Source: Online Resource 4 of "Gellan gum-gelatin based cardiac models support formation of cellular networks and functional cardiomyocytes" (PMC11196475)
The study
The authors culture human iPSC-derived cardiomyocytes with a gellan gum-gelatin hydrogel, either alone, with adipose stem/stromal cells, or with these plus endothelial cells (HUVEC), and compare cell shape, beating and calcium handling.

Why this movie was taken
It is a calcium recording of the control, cardiomyocytes (line UTA.04602.WT, healthy donor) plated alone on top of the hydrogel (3D monoculture). Calcium measurements were made at day 14. Cells were loaded with the calcium dye Fluo-4 AM (brighter when calcium rises) and kept at 37 °C; no pacing is described, and spontaneously beating cells were recorded. Widefield fluorescence, 20x air objective, single panel. The image is in false colour, presumably blue for low and green to red for high signal; no colour key is given. Recordings in the study lasted 30 s; no clock or scale bar is printed. The identification rests on the file number matching the text. Not stated: whether this is before or after 1 µM adrenaline.

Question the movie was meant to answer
Does the calcium signal in these cardiomyocytes change over time, in which cells, and by how much?

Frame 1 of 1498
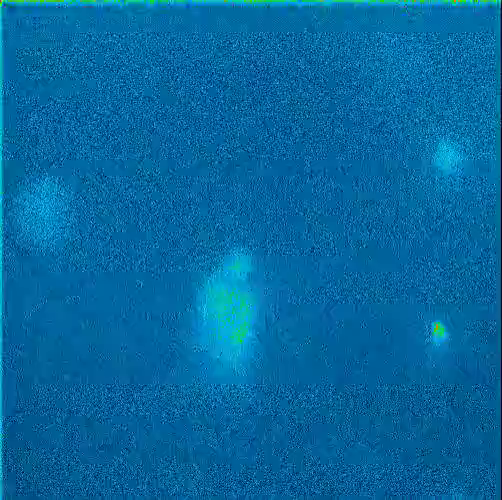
These are human iPSC-derived cardiomyocytes sitting as isolated cells or small clumps on a gellan gum-gelatin gel, with no stromal or endothelial partners. In such cells generally, spontaneous depolarisation opens L-type calcium channels, the entering calcium triggers more release from the sarcoplasmic reticulum through ryanodine receptors, and the rise drives contraction. SERCA and the sodium-calcium exchanger then clear it before the next beat. Fluo-4 reports this cycle as a rise and fall in brightness, so the recording asks which cells cycle without pacing, how strongly, and whether separate ones keep time together.

At this moment the largest body, elongated and with a small lobe at one end, holds moderate Fluo-4 signal, strongest along one flank. It is probably a small aggregate, though no cell borders are resolved. A much smaller, compact body off to its side is the brightest; it could be a calcium-loaded or dying cell, or a rounded one with concentrated dye. Two fainter, diffuse patches are probably cells out of focus on the soft gel. Wide dark gaps suggest little contact for gap-junction coupling. Because Fluo-4 brightness also depends on dye loading and thickness, one frame cannot tell resting calcium from a transient.

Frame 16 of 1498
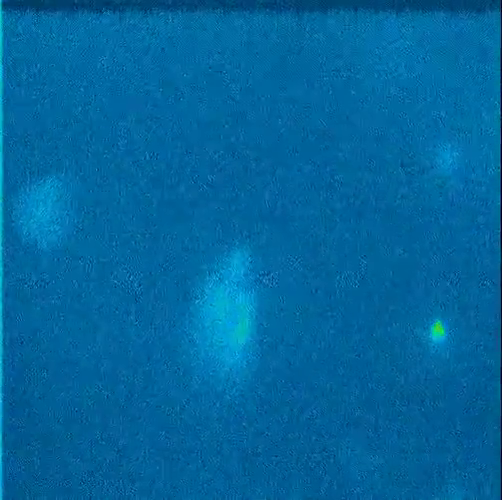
The elongated aggregate is probably in the falling phase of a calcium transient, with SERCA returning calcium to the sarcoplasmic reticulum and the sodium-calcium exchanger expelling the rest. Its Fluo-4 signal declines progressively across the body and the small lobe, leaving the flank brightest, over about 0.3 s if the file spans the full 30 s. That is a plausible pace for clearance in iPSC-derived cardiomyocytes. No rise has been seen yet, so the beat itself is inferred.

The smaller of the two diffuse patches fades too, while the larger one holds nearly steady, which argues against bleaching or lamp drift as the whole cause. The two fading bodies could be coupled through unseen cells, or coincide by chance; one decline cannot decide. The compact bright body loses a little signal at the very start, possibly a first-frame effect, then stays high, which fits a non-cycling, calcium-loaded or dye-rich cell.

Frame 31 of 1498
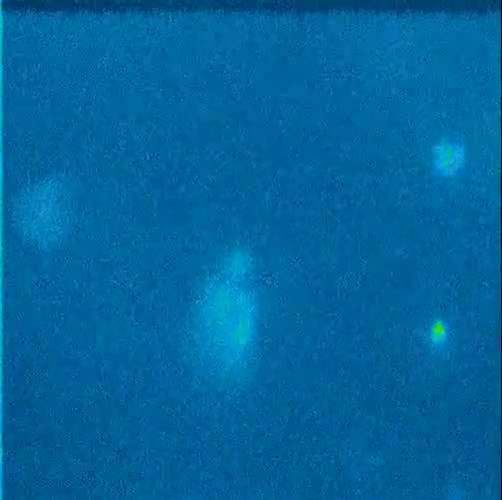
The small diffuse patch fires a calcium transient, the first rise seen in this recording. Its Fluo-4 signal climbs from near background to a peak in about 0.1 s, assuming the file spans 30 s, stays high briefly, and is already falling by the end. A fast rise and slower fall fit calcium entry triggering release from the sarcoplasmic reticulum, followed by clearance through SERCA and the sodium-calcium exchanger. It is therefore very probably a live, spontaneously active cardiomyocyte or small clump; its square outline is a compression effect.

The elongated aggregate does not rise with it and keeps dimming slightly, which weakens the earlier idea that the two are coupled. They probably follow separate pacemakers, as expected across a wide gap, although one event cannot exclude a long delay. The larger patch also dims a little, from slow clearance or bleaching. The compact body stays bright without cycling.

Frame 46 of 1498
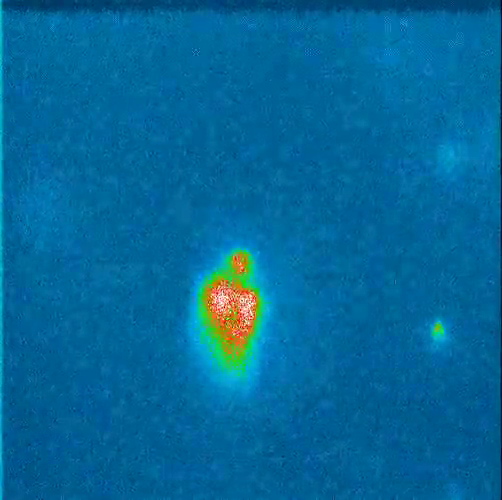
The elongated aggregate now fires a large calcium transient, supporting the earlier inference that its dimming was the tail of a previous beat. Fluo-4 jumps within about 40 ms, if the file spans 30 s, peaks roughly 0.2 s after onset and is beginning to fall. The abrupt upstroke fits L-type calcium entry triggering sarcoplasmic reticulum release; the broad peak probably reflects release and clearance briefly balancing, though the strongest areas may saturate the colour scale, hiding the true amplitude.

The lobe and main body rise together at this sampling, so they are probably one electrical unit. The flank and opposite shoulder brighten most, through greater thickness, dye or release; contraction cannot be separated from the brightness change.

The small patch returns nearly to baseline as the aggregate peaks. Its lead of a few tenths of a second is long for gap-junction conduction, favouring separate pacemakers. The larger patch fades substantially, now favouring calcium clearance over bleaching, while the compact body still does not cycle.

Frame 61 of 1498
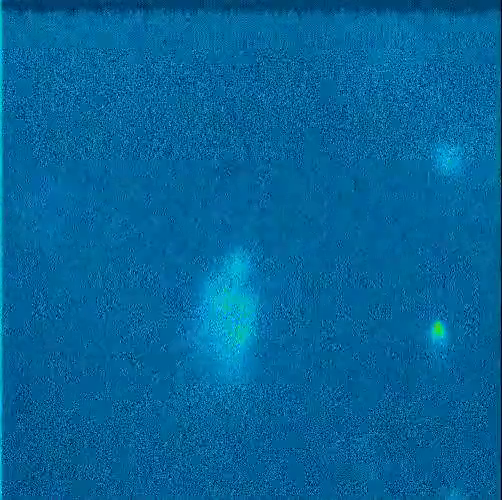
The elongated aggregate clears its calcium after the beat, while the small patch already fires again. The aggregate's Fluo-4 signal drops steeply over the first 0.1 s, then more slowly, reaching about its pre-beat level by 0.3 s (if the file spans 30 s). This fits SERCA and the sodium-calcium exchanger working fastest while calcium is high, although dye kinetics and the colour scale also shape the curve. Lobe and body decline together, supporting one electrical unit, and the flank again keeps the last signal.

The small patch rises within about 0.1 s, holds briefly and falls back, roughly half a second after its first transient. It has thus fired both before and after a single aggregate beat, with no aggregate response so far to the second. This strengthens the case for separate pacemakers, the patch's probably the faster, though more cycles are needed. The larger patch stays dim and the compact body shows no clear cycling.

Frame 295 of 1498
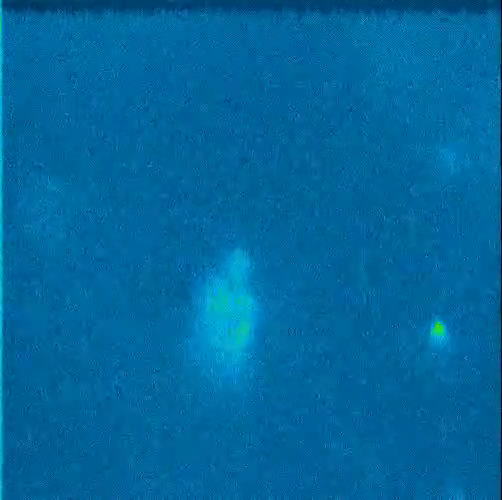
The small patch fires irregularly and then, near frame 208, makes a calcium transient far larger than any earlier one. Its Fluo-4 signal stays above half height for about 0.4 s (if the file spans 30 s), against 0.2–0.3 s before, then drops to a steady low with no transient for the last 1.4 s. A large release that leaves the stores to be refilled could explain the silence, as could a pacemaker that has stopped for a while; the dye cannot tell these apart. My suggestion that this patch is the faster pacemaker holds only between such silences.

The elongated aggregate keeps beating without run-down, and its intervals shorten from about 1.3 s to 1.05 s, near 58 beats per minute. Each time it clears to much the same resting level, so stores are probably refilled. Just before the last beat a small spot on the flank brightens for roughly 0.1 s while the lobe and opposite shoulder stay at rest, which fits local early release. In other iPSC-derived cardiomyocytes calcium sparks tend to recur at the same site [PMC3567046].

The larger patch completes several slow transients, so its signal is cyclic and it is probably a living clump; the last one fades mostly before the aggregate fires. The compact body remains bright without cycling.

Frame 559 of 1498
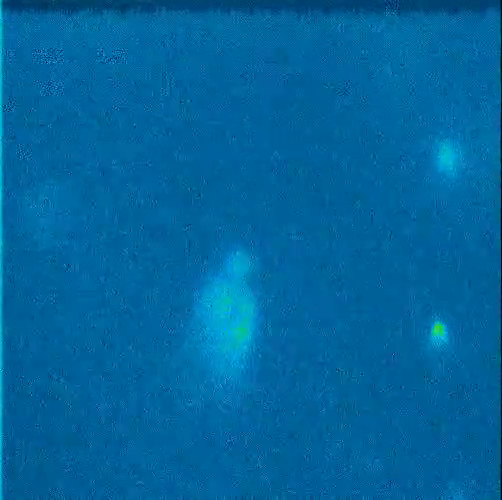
The elongated aggregate pauses: after a beat near frame 326 it rests at low Fluo-4 until frame 414, about 1.75 s if the file spans 30 s, then resumes at roughly 1.2 s per beat. Calcium had cleared normally before the pause and the next transient is full-sized, so a delayed pacemaker is likelier than failed release. The same small spot on the flank brightens just before the beat that ends the pause, with the shoulder and lobe still at rest, which makes early local release or a leading site there more plausible.

The small patch stays silent until about frame 390, more than 3 s after its large transient, then returns to firing every 0.6–0.7 s, near 95 per minute; it fires twice around the aggregate's latest beat. Its silence began well before the aggregate's pause and overlaps it only in part, so a shared cause is not evident.

The larger patch cycles slowly, about every 1.3–1.5 s: its signal rises within about 0.15 s, stays up for roughly 0.4 s, then fades. Its latest rise coincides with one firing of the small patch but not the next.

A fourth, very faint and diffuse body beyond the small patch also rises and falls, about every 0.9 s, and is probably another beating clump far out of focus. Four bodies thus keep different rhythms, which favours separate pacemakers. The compact body still does not cycle.

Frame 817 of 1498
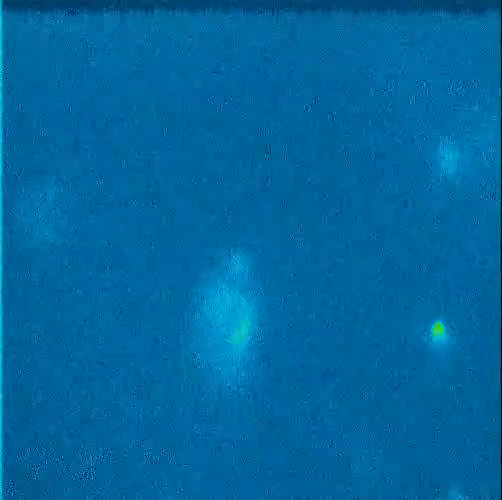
The small patch changes from quick, small firings about 0.35–0.5 s apart to a second very large calcium transient near frame 799. Its Fluo-4 signal climbs several times further than in the firings just before and stays above half height for about 0.4 s (if the file spans 30 s), much like its first large one. It therefore releases calcium in very unequal amounts: small firings may be partial releases or single cells of a clump, and the large ones fuller releases, but this is a guess because no cell borders are resolved.

The larger patch rises about 0.1 s ahead of this large transient, while the aggregate is quiet. This second near-coincidence leaves coupling of the two patches open, but chance overlap remains plausible across that gap.

The aggregate keeps beating strongly. Its completed intervals run from about 1.0 to 1.2 s, and the latest is already at least 1.2 s at the end, which is within its ordinary variability. Calcium returns to a low resting level about 0.5 s after the upstroke, so clearance is not failing. The flank begins to lose signal slightly before the opposite shoulder, while the lobe peaks no later than the flank, so this beat's peak order does not by itself mark a leading site. The compact body still does not cycle.

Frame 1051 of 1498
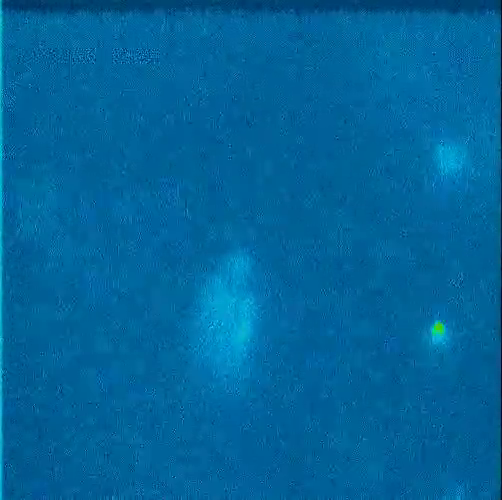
The small patch goes almost silent for about 2 s after its large transient and starts firing clearly again near frame 930. This repeats what followed its first large transient, though the silence is shorter, which strengthens the idea that a large release is followed by a recovery period; store refilling is one possible cause. By the end its clear firings are about 0.6 s apart, near 100 per minute, while the aggregate fires once.

The aggregate still fires strong calcium transients every 1.2–1.3 s. Fluo-4 climbs sharply, peaks within about 0.2 s and clears almost to rest about 0.5 s after the rise (if the file spans 30 s), so release and clearance show no obvious run-down. Where a beat is caught midway through its upstroke, as near frames 883 and 943, the flank is brighter than the opposite shoulder, but the shoulder exceeds it at the peak. A fixed difference in dye or thickness would not easily reverse like that, so this strengthens the flank as a probable leading site, although the brightest areas may saturate.

The larger patch is bright with one firing of the small patch, fades through the aggregate's latest beat and stays dim during the next firings. Simple one-to-one coupling remains unlikely, and separate pacemakers still fit best. The compact body does not cycle.

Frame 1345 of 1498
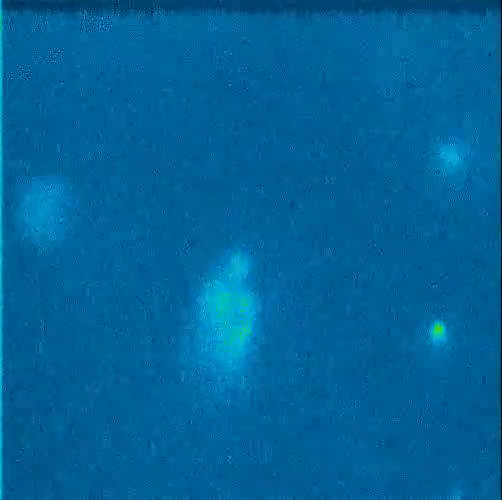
The aggregate still makes strong calcium transients late in the recording, so release and clearance look sustained. Fluo-4 leaps from its resting low to near its peak within about 0.16 s, stays there briefly, then drops nearly to rest over 0.3 s (if the file spans 30 s). Its intervals since frame 1051 range from about 1.15 to 1.4 s, modestly longer than around frame 295.

A faint glow on the flank appears between beats but dims about 0.2 s before the upstroke. A local release that fails to start a beat would fit, as would residual calcium or noise, so the glow is not a reliable herald of each beat.

The small patch makes two more large calcium transients, near frames 1081 and 1261, each larger than its neighbours but smaller than the ones near 208 and 799. Each is followed by about 1 s before the next clear firing, whereas smaller firings often follow one another in 0.5–0.7 s. Around the latest aggregate beat it fires twice, weakly and then more strongly with the aggregate's upstroke, and is rising again at the end.

The larger patch now rises as the aggregate clears, where before it led, and just as the small patch dips. These shifting phases favour independent pacemakers and weaken patch-to-patch coupling. The compact body still does not cycle.

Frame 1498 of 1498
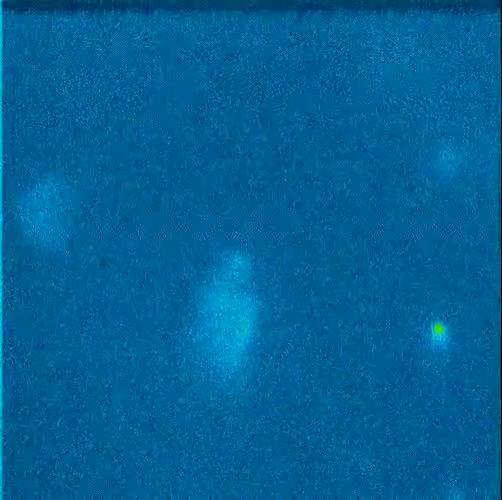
The aggregate ends the recording with another nearly full-sized calcium transient and then rests, so release and clearance have held up without pacing. Fluo-4 goes from rest to its peak within about 0.2 s and is nearly back to its pre-beat level by 0.75 s (if the file spans 30 s). The lobe and body still act as one unit. Flank and opposite shoulder are almost equally bright in the first high frame, so this beat adds only a little support for the flank as leading site.

The small patch makes one more large transient near frame 1405, then pauses about 0.9 s and fires twice around the last aggregate beat, roughly 0.6 s apart, the second time more strongly. The larger patch rises only as the aggregate finishes clearing, much as near frame 1345 but unlike earlier, which suggests similar rates drifting past each other rather than fixed coupling. The faint fourth body also rises near the end, out of step with the aggregate.

Overall, four bodies cycle on largely separate rhythms; the compact one never clearly does. The amplitudes are uncalibrated, so calcium concentration cannot be read from them.

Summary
These human cardiomyocytes cycle calcium without pacing. In such cells, L-type calcium entry and sarcoplasmic reticulum release both feed the transient and SERCA refills the store [PMC3069979]. Times assume 1498 frames span 30 s; a comparable Fluo-4 protocol sampled every 20 ms for 30 s [PMC5924967].

The elongated aggregate begins in the probable tail of a beat and then fires 24 transients, averaging 1.24 s apart (near 49 per minute). Each peaks within about 0.2 s, lasts about 0.3 s at half height and clears nearly to rest, lobe and body together. Intervals range from 1.03 to 1.38 s, apart from one pause of 1.75 s (frames 326–414). Excluding the pause, the mean interval lengthens mildly, from about 1.16 s in the first half to 1.27 s in the second. No failure of release or clearance is visible.

The small patch fires irregularly, often every 0.45–0.7 s, with very unequal transients; its two largest (near frames 208 and 799) are each followed by a long near-silence. The larger patch has slower, fairly regular transients about every 1.4 s. A very faint fourth body cycles about every 0.9 s. Separate pacemakers are the probable explanation. The compact body stays bright without clear cycling.

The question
Yes, the calcium signal changes over time, so the movie answers when and where clearly but how much only partly. The aggregate cycles most strongly, from low signal to the top of the display scale on every beat (frame 46; matching beats near 1012, 1330 and 1459). The small patch (frames 31, 52, 208, 799) and larger patch (244, 532, 1423) give weaker transients, and the fourth body is barely above background. The compact body does not clearly cycle. Amplitude remains relative because Fluo-4 is uncalibrated, bright areas may saturate, and focus and thickness differ. Individual cells within the aggregate are not resolved, and the adrenaline condition is unknown.

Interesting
1. The small patch's two largest transients are followed by about 3 s and 2 s of near-silence, and several mid-sized ones by about 1 s. Store refilling after a large release could explain this, as could a pacemaker that stops and restarts. Confidence is high for the pattern, low for the cause. Simultaneous voltage and store-calcium imaging, with caffeine to test store content after a large transient, would decide.

2. The four active bodies keep different rates and no consistent phase with one another, suggesting cardiomyocytes alone on this gel form electrically separate islands. Confidence is fairly high for separate rhythms, moderate for absent coupling. Pacing one body while imaging the others, plus connexin-43 staining, would test this; the same test in co-culture would show whether partner cells bridge the gaps.

3. A small spot on the aggregate's flank glows about 0.1 s before some beats (clearest near frames 262 and 412), and in every beat caught midway through its upstroke the flank is further along than the opposite shoulder. This could be a leading site. Confidence is moderate: the lead is probably under one frame, the glow is absent before many beats, and the colour scale is not linear. Faster, unsaturated imaging with activation maps would decide.

4. The aggregate pauses once, for about 1.4 times its mean interval, then resumes. A purely dropped beat should give nearer twice the interval, so a delayed pacemaker is likelier. Confidence is high for the pause, low for its cause. Ivabradine alters beat-rate variability in such cells [PMC6773847], so longer voltage recordings with and without it would test this.

